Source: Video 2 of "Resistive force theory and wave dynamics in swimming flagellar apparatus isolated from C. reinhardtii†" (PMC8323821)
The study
The authors isolate the flagellar apparatus (two flagella still joined at the basal body, without the cell) from a wall-less Chlamydomonas reinhardtii strain (SAG 83.81), reactivate it with ATP, and study how the two flagella beat relative to each other and how the apparatus swims.

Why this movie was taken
It follows one freely moving apparatus near a casein-blocked glass surface in a 100 µm deep chamber. Phase contrast was recorded at 1000 frames per second; images were inverted and the mean intensity subtracted, so the object is bright on dark. There is no fluorescent marker. In such processed images the basal body appears as a bright sphere, and the flagella are the thin filaments attached to it. The blue line is the basal body's path, found by a Gaussian fit. Single panel, axes in pixels, printed clock from 0 to 3192 ms; distinct frames appear to be about 7 ms apart, many repeated in the file. A scale bar is present but its value is not readable.

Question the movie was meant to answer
What path does the basal body take over time as the apparatus moves with its two flagella?

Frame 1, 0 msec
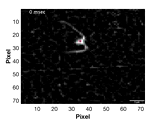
The flagellar apparatus is a swimmer reduced to its motor: two flagella joined through their basal bodies, with no cell to push. In each axoneme, dynein arms use the added ATP to slide neighbouring microtubule doublets. Because the doublets are tied together and anchored at the base, sliding becomes bending, and bends travel from base to tip. In intact Chlamydomonas, the two flagella usually beat as a near-mirror-image breaststroke, their bases coupled by the distal striated fibre. At this scale viscosity dominates, so the basal body moves only while the flagella deform. Tracking it asks how two beats add up: matched beats should give oscillating forward progress, whereas differences in frequency, phase or mean curvature should turn the apparatus and curve its path.

Here both flagella are attached and fold backward on either side of the bright basal body, which sits inside their V. They are not mirror images: one leaves in a long, shallow arc that curves near its tip, while the other turns sharply close to its base and then runs nearly straight. They are probably at different beat phases or have different intrinsic curvature, though tilt out of focus could contribute. One frame cannot show stroke direction or active beating, and the path has only its starting point.

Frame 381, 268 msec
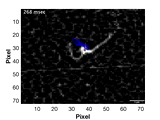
The apparatus is actively beating, and its two flagella run at different rates, so their timing slides while the basal body gains an oscillating drift and a steady turn. Dynein-driven bends run from base to tip in both. The flagellum that began hooked near its base repeats its backward fold about every 38 ms. Its partner, the long arc of the first frame, closes into a loop about every 45 ms, then unrolls to reach outward and sweeps back. They start nearly together, are opposed near 106 ms, when the partner is looped and the hooked flagellum swept back, and loop together near 200 ms. This slip points to weak basal coupling.

Both flagella swing the same way around the junction, by very roughly 60°, so the whole apparatus is rotating. Unequal viscous forces from the two beats, in frequency, stroke shape or mean curvature, probably produce this torque. The basal body lingers near its start for about 90 ms, then advances mostly away from the V's opening, gaining about a third of a flagellar length. Its path is a dense, back-and-forth band, as expected if each stroke largely reverses the last and leaves only a small net gain.

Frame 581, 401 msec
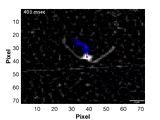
The two flagella keep full-sized strokes but pass from opposed to nearly matched, as their unequal rates predict. Near 291 ms the partner flagellum is looped while the more hooked one is nearly straight, and near 308 ms they have exchanged: the partner reaches outward and the other is hooked. The faster one then gains on its partner; by about 380 ms both are curled, and by 401 ms both sweep back in a nearly symmetric V. Such phase slip again fits weak basal coupling.

The basal body moves ahead as the partner sweeps back with its bend near the base, as at 325 and 370 ms, and slips back as that bend closes into a loop and unrolls. This fits a breaststroke: an extended power stroke propels, then a curled recovery stroke, with less drag, partly undoes the gain. Net progress is slow while the strokes oppose each other and faster in the second half. Better-matched strokes probably cancel more of each other's sideways force, leaving thrust along the V's axis. The V turns by about 25° meanwhile, so the path bends because the whole swimmer keeps rotating.

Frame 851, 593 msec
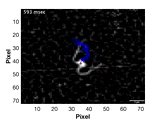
The apparatus rows with both flagella and its path curves toward one side, so the flagella can now be called outer and inner to the turn. Neither is idle. The outer flagellum, the earlier partner, loops near 426, 470, 515 and 558 ms, one beat per 45 ms. The inner makes a full stroke about every 38 ms: it folds near its base, carries the fold outward as a loop, then extends. Both loop together near 426 and 465 ms, but by about 543 ms they are out of step, the outer swept back while the inner's bend has already moved toward its tip.

The basal body advances as the outer flagellum sweeps back and recoils as it loops and reaches out. These swings shrink from about a quarter to a tenth of a flagellar length as the match is lost, because the two flagella no longer push and recoil together. Net gain is nearly a third of a flagellar length.

The V rotates with the path by about 45°. Since both flagella beat throughout, the torque must come from a difference between two active strokes, in size, shape or mean curvature, rather than from an idle oar.

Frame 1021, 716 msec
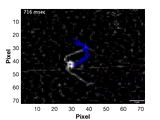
The two flagella come back into step, and their thrusts add. The outer loops near 600, 644 and 690 ms and the inner near 616, 655 and 694 ms, so the inner, beating about every 38 ms against 45 ms, closes the gap with each stroke. At 616 ms the inner is looped while the outer already reaches out with only its tip bent; by 694 ms both are deeply hooked, and now both form an open V.

The basal body surges forward when both flagella sweep back and slips back as they loop and reach forward, losing most of each gain. Near-synchronous strokes add the flagella's thrust, and their recoil too: the swing grows to a little over a quarter of a flagellar length. Beat-averaged progress is also among the fastest so far, about two flagellar lengths per second.

The V and the path nevertheless keep rotating toward the inner flagellum, by about 30° here. Turning therefore does not depend on the strokes being mismatched in time; a lasting difference in mean curvature or stroke size could supply the torque.

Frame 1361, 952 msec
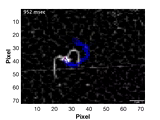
The apparatus keeps rowing around a tight arc: its V has swung nearly another quarter turn toward the inner flagellum, and the path now curls back toward its origin. A persistent left-right asymmetry between the two beats probably maintains this torque.

The outer flagellum makes five beats, looping near 739, 784, 826, 870 and 915 ms, each bend starting near the base and leaving at the tip. The inner makes about six, with loops near 739, 806, 843, 882 and 918 ms among them. Both loop together near 739 ms; they are opposed by about 806 to 846 ms, when the inner loops while the outer is folded near its base or outstretched; and they loop together again near 918 ms. One whole slip thus takes about a fifth of a second, as expected when one flagellum gains a full beat on the other. Bound only through their basal bodies, they are not locked.

The basal body's back-and-forth swing is small while the strokes oppose each other and about twice as large when they match. Averaged over beats it gains ground throughout, nearly a third of a flagellar length.

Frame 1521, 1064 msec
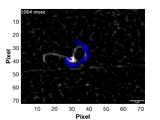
The apparatus now rocks and turns with slower net travel, because its two flagella beat largely out of step. From 968 to 1030 ms they take opposite shapes: the outer loops near 966 and 1008 ms while the inner is extended, and the inner loops near 986 and 1025 ms while the outer is extended. The offset keeps drifting, because the inner still completes a beat sooner; by 1058 ms both are curled again.

The basal body swings back and forth largely over ground it has already covered, gaining only about 0.15 of a flagellar length, and at 1024 and 1064 ms it shifts toward the looped inner flagellum. Alternating strokes probably push it side to side and leave less thrust along the V's axis; its forward-and-back swing is only about half as large as when the strokes matched. The V still turns by roughly 20° in the earlier direction, so the turning bias does not need matched strokes.

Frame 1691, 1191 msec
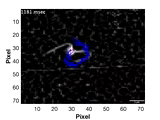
The apparatus regains net forward travel because its two flagella pass through step again. From 1086 to 1142 ms both sweep back, hook forward, sweep back and hook again; the basal body moves ahead with each backward sweep and slips with each hook, yet gains ground. Aligned strokes probably cancel sideways forces and add thrust along the V's axis.

The match then fades. At 1164 ms the outer flagellum reaches sideways while the inner is already swept back, and by 1181 ms (the printed clock) the outer is bent near its base while the inner's fold has moved distally, so the inner has run ahead. This return to step, about a fifth of a second after the last, and its loss are what a steady frequency mismatch produces. In reactivated cell models the trans flagellum beats 30–40% faster than the cis (PMC3973360); a similar but smaller mismatch with weak basal coupling could explain the slip, though nothing here identifies which flagellum is trans.

The V itself turns only modestly here, but the basal body now heads back toward its starting region, nearly closing a loop.

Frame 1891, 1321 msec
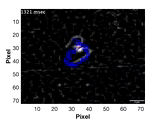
The apparatus is closing its loop by continuing to row around a tight circle, and the basal body now lies within about a fifth of a flagellar length of the earliest stretch of its path. The V turns by about 30° in the same direction as before, so the left-right asymmetry behind the torque has probably persisted for nearly the whole circuit.

The flagella go from opposed to nearly matched once more. The outer loops near 1193, 1235 and 1280 ms. The inner shows its distal hook near 1215, 1254 and 1294 ms, when the outer is outstretched with at most its tip bent. With each beat the inner gains on its partner, and at 1321 ms both are folded back from sharp bends close to the base.

The basal body swings forward as the outer flagellum sweeps back with a basal bend, as near 1310 ms, and recoils as that bend rolls outward. Its beat-averaged advance continues throughout and is fastest at the end, as the strokes come together, which fits thrust adding along the V's axis.

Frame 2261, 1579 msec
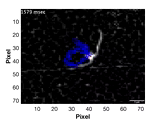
The apparatus does not stop at its closed loop but starts a second lap, so whatever biases its turning persists from beat to beat. The basal body retraces the early stretch of its path and then runs slightly outside it, gaining about 0.4 of a flagellar length, while the V rotates by about 70° in the same sense as before. A built-in difference in stroke shape or mean curvature explains such repeated turning better than a passing disturbance.

The outer flagellum loops near 1327, 1375, 1420, 1467, 1512 and 1557 ms, still one beat per 45 ms, and each bend runs from base to tip. Near 1366 ms both flagella are folded together. Their match then loosens, with the smallest back-and-forth swing of the basal body near 1467 ms, and returns by 1557 ms, when both are looped. By 1579 ms the outer is only beginning its sweep while the inner already trails, so the inner has moved ahead again. The dynein-driven rhythms are thus each steady, and only their relative timing drifts.

Progress continues through the slip but is slower, by roughly half, while the strokes are out of step.

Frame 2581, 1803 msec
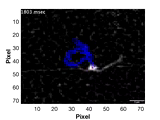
The apparatus swings its second lap wide: the basal body gains ground beat after beat, about a third of a flagellar length in all, and is now clearly outside the first loop. The V keeps rotating in the same sense, by about 50°, reaching a near-symmetric U at 1769 ms. The turning bias therefore persists, but the circle is not fixed. Variation in propulsion relative to turning, perhaps as the relative phase drifts, probably shifts or widens it.

The outer flagellum loops near 1605, 1647, 1691, 1736 and 1781 ms, so its dynein-driven beat holds at 45 ms. Each bend forms near the base, closes into a loop and rolls out to the tip as the shaft reaches outward. The inner flagellum, fainter and partly hidden by the path, shows its sharp basal bend near 1627, 1666, 1708, 1745 and 1783 ms, a shorter beat of about 39 ms. The two are opposed near 1691 ms, when the outer is looped and the inner trails nearly straight, and have returned to step by 1781 ms, when both are looped. The frequency mismatch seen on the first lap therefore continues.

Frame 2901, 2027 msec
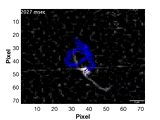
The apparatus turns the corner of its second lap: after heading away from the first loop, the basal body now heads toward the side of the inner flagellum. The V rotates in the same sense, by about 50°, so the torque bias still holds. This favours a loop whose centre has shifted over the steady widening I suggested at 1803 ms.

The outer flagellum loops near 1826, 1870, 1915, 1960 and 2007 ms, each bend passing from base to tip, which shows a steady dynein-driven rhythm. The inner beats faster, folding sharply near its base about every 38 ms. Both are looped at 1826 ms; by 1870 ms the outer is looped while the inner lies nearly straight, and near 1938 ms the outer is outstretched while the inner is folded. Near 2005 ms both are bending back again, so the two have slipped past each other by about one more beat.

The basal body's progress follows this slip: slow, under one flagellar length per second, while the strokes are opposed near 1865 to 1915 ms, then nearly twice as fast as they come together. Opposed strokes probably spend more of their force pushing the base sideways.

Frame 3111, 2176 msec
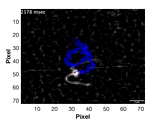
The apparatus is ratcheting forward, each outer-flagellum sweep carrying it further than the following hook takes it back. The basal body is ahead when the outer flagellum is extended and sweeping, near 2077 and 2128 ms, and behind when it is curled, near 2055, 2105 and 2150 ms. It loses about half of most gains but still nets roughly a quarter to a third of a flagellar length, as low-drag recovery would allow. Meanwhile the outer flagellum, caught at the same stage of successive beats, points about 50° further round. The apparatus is therefore turning as it advances, a little faster than before, and the path bends toward the inner flagellum's side.

The outer flagellum loops near 2055, 2100 and 2145 ms, keeping its 45 ms beat, with the bend passing from base to tip each time. The inner flagellum is folded together with it near 2050 ms, but by 2145 ms the inner is outstretched while the outer is looped. The inner's shorter beat has carried it about half a cycle ahead in two strokes, so the basal link is still too weak to hold the two together.

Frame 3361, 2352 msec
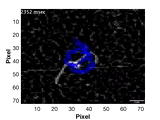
The apparatus turns the last corner of its second lap and rows back onto the lower edge of its first loop. The V rotates by about another 50° in the same sense, so the turning bias continues without a break.

At first the flagella match: both loop near 2190 ms, both extend at 2206 ms, both loop at 2234 ms as the basal body slips back, and it advances as both then extend and sweep back. By 2296 ms they differ, the outer bent at its tip and the inner near its base. At 2307 ms the inner is looped while the outer is extended, and at 2324 ms the outer loops while the inner is extended and the basal body recoils.

The outer flagellum loops near 2190, 2234, 2279 and 2326 ms, a steady 45 ms beat whose bend runs base to mid-shaft to tip. The inner loops near 2268 and 2307 ms, about 39 ms apart, and so runs ahead by a fraction of a cycle with every beat. Going from matched to opposed in little more than 100 ms is what this mismatch predicts if basal coupling is too weak to correct it.

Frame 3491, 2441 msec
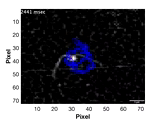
The outer flagellum shows two clear stroke cycles: swept back with a basal bend, curled into a loop, unrolled sideways with a hooked tip, then swept back again. It repeats at 2352, 2396 and 2441 ms, and the bend can be followed from base through mid-shaft to tip. This is the same beat of about 45 ms, the dynein activity switching steadily along the axoneme.

The basal body retreats while the outer flagellum curls and reaches, then jumps ahead as it sweeps back, so sweep is the power stroke and hook and reach are the recovery. Net gain is about a fifth of a flagellar length, along the first loop's edge, with little turning.

The inner flagellum is first out of step, outstretched while the outer loops near 2369 ms, but near 2414 ms both are curling and by 2441 ms both form similar arches. It beats faster, near 38 ms, and so catches up because basal coupling is too weak to lock the two phases.

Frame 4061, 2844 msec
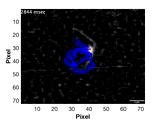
The apparatus completes its second lap near 2690 to 2740 ms and rows on over ground it has already covered, crossing the early side of its first loop, while the V turns by roughly a quarter turn in the same direction as before. Two laps in the same direction, each taking about 1.4 s, again point to a persistent asymmetry between the beats.

The basal body rocks with every stroke: it slips back as the outer flagellum loops, as at 2508 ms, moves ahead as that flagellum sweeps back, and nets about 0.6 of a flagellar length. The outer flagellum loops nine times, from about 2458 to 2820 ms, 45 ms apart, so the dynein-driven rhythm is unchanged after more than 50 beats.

The inner flagellum is faint and partly hidden by the path, but it keeps beating, alternating between outstretched and folded forms at its own faster rate. Both flagella curl together near 2500 ms; by 2570 ms the outer reaches out while the inner is hooked far along its shaft, and the slip then carries on through another cycle. Each flagellum keeps its own time, while the direction of turning does not change.

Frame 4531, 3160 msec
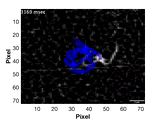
The apparatus keeps circling on its third lap: the V swings by very roughly another quarter turn toward the inner flagellum, and the basal body bulges about 0.3 of a flagellar length outside the earlier loops. The turning asymmetry therefore lasts almost to the movie's end, while the loop's centre wanders, probably as relative phase drifts.

The outer flagellum loops near 2862, 2906, 2951, 2996, 3041, 3088 and 3136 ms, a steady 45 ms beat in which each bend passes from base to loop to tip hook before the next forms at the base. Both flagella loop together at 2862 and 2906 ms. Near 2996 ms they are out of step, and the basal body's swing and its net progress are both reduced; progress then recovers as the strokes realign toward about 3085 ms. Net gain is about 0.45 of a flagellar length.

The inner flagellum changes from folded to nearly straight at 3063 ms, then curls again, one stroke among many at its faster rate. Both flagella are freely beating while they turn the apparatus.

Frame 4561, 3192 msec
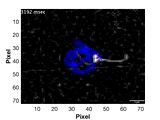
The apparatus ends mid-stroke, and its outer flagellum shows bend propagation directly: at 3169, 3175, 3180, 3186 and 3192 ms, one bend deepens near the base, closes into a loop, unrolls and nears the tip, leaving the shaft almost straight. Dynein-driven sliding is therefore switching progressively from base to tip. These 23 ms cover about half of the 45 ms beat; the backward sweep that should complete it is not seen.

The basal body edges toward the outer flagellum while the loop closes, then recoils toward the inner by very roughly a sixth of a flagellar length as it unrolls. Much of this motion is sideways, as earlier out-of-step strokes also produced.

Meanwhile the faint inner flagellum stretches out, then arches near its base, so the two are roughly half a cycle apart, probably pushing sideways. Over the whole movie, such oscillation plus a persistent turning bias draws overlapping, wandering loops.

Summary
The apparatus is a cell-free breaststroke swimmer: ATP-powered dyneins bend two axonemes joined at the basal bodies, and viscous drag turns those bends into movement. Throughout, the basal body surges forward and recoils, keeping only part of each gain, and advances about 1.5 flagellar lengths per second on average. It drifts and then curves (0–716 ms), nearly closes a loop by about 1321 ms, makes a second, shifted lap by about 2700 ms, and is on a third at 3192 ms. The V rotates in one sense, toward the inner flagellum, for a little over two turns, at a fairly steady 25° or so per 100 ms.

Both flagella beat throughout, sending bends from base to tip: the outer at about 22 beats per second (45 ms) and the inner at about 26.6 (38 ms). Their relative phase therefore slips one full cycle about every 225 ms, about 14 times in all. They are matched, for example, near 200, 690, 1110 and 2210 ms and opposed near 1010 and 2140 ms. When matched, the basal body's back-and-forth swing is about a quarter of a flagellar length; when opposed it is about half that and more sideways. A persistent asymmetry between the beats probably causes the turning.

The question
The basal body follows overlapping, wandering loops with beat-by-beat back-and-forth motion, all traced in the same direction. It covers an area slightly over one flagellar length across and ends about three quarters of a flagellar length from its start. The movie answers this clearly for this apparatus: 716 ms shows the curved first half-lap, 1579 ms the closed loop and exit from it, 2352 ms the displaced second loop, and 3192 ms the overlapping third. It only partly explains why. The frequency difference is clear, but how mean curvature and stroke size share in the torque cannot be settled from the path, particularly because it often hides the inner flagellum.

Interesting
First, the flagella are not locked. The inner is about 20% faster, resembling the trans–cis mismatch of 30–40% in reactivated cell models (PMC3973360), and the slip is nearly uniform, so coupling through the basal bodies and fluid is too weak to hold them. Beat-averaged progress also seems to pulse at the slip rate, fastest around matching. Confidence is high for the mismatch, moderate for the pulsing; test by changing calcium or disrupting the distal striated fibre.

Second, the apparatus turns toward its faster flagellum. A faster oar of equal stroke would be expected to push the apparatus toward the slower side, so frequency alone is probably not the cause. The outer flagellum's beat moves the basal body nearly twice as far as the inner's, and its bending appears larger, so a stronger or more curved outer stroke may set the turn while phase slip moves the loop's centre. I am confident of the pattern, less of the cause. Resistive-force simulations using the traced shapes, swapping one flagellum's frequency, mean curvature or amplitude, would test it; many apparatuses at different heights would test for a surface effect.

Third, the apparatus keeps forward-type, asymmetric strokes without a cell, so waveform control probably resides largely in the axonemes, as in single reactivated axonemes whose static curvature makes their beat asymmetric (PMC4924999). Confidence is moderate. High calcium, which converts Chlamydomonas flagella to symmetric waves in cell models (PMC4415241), should abolish or reverse this propulsion.

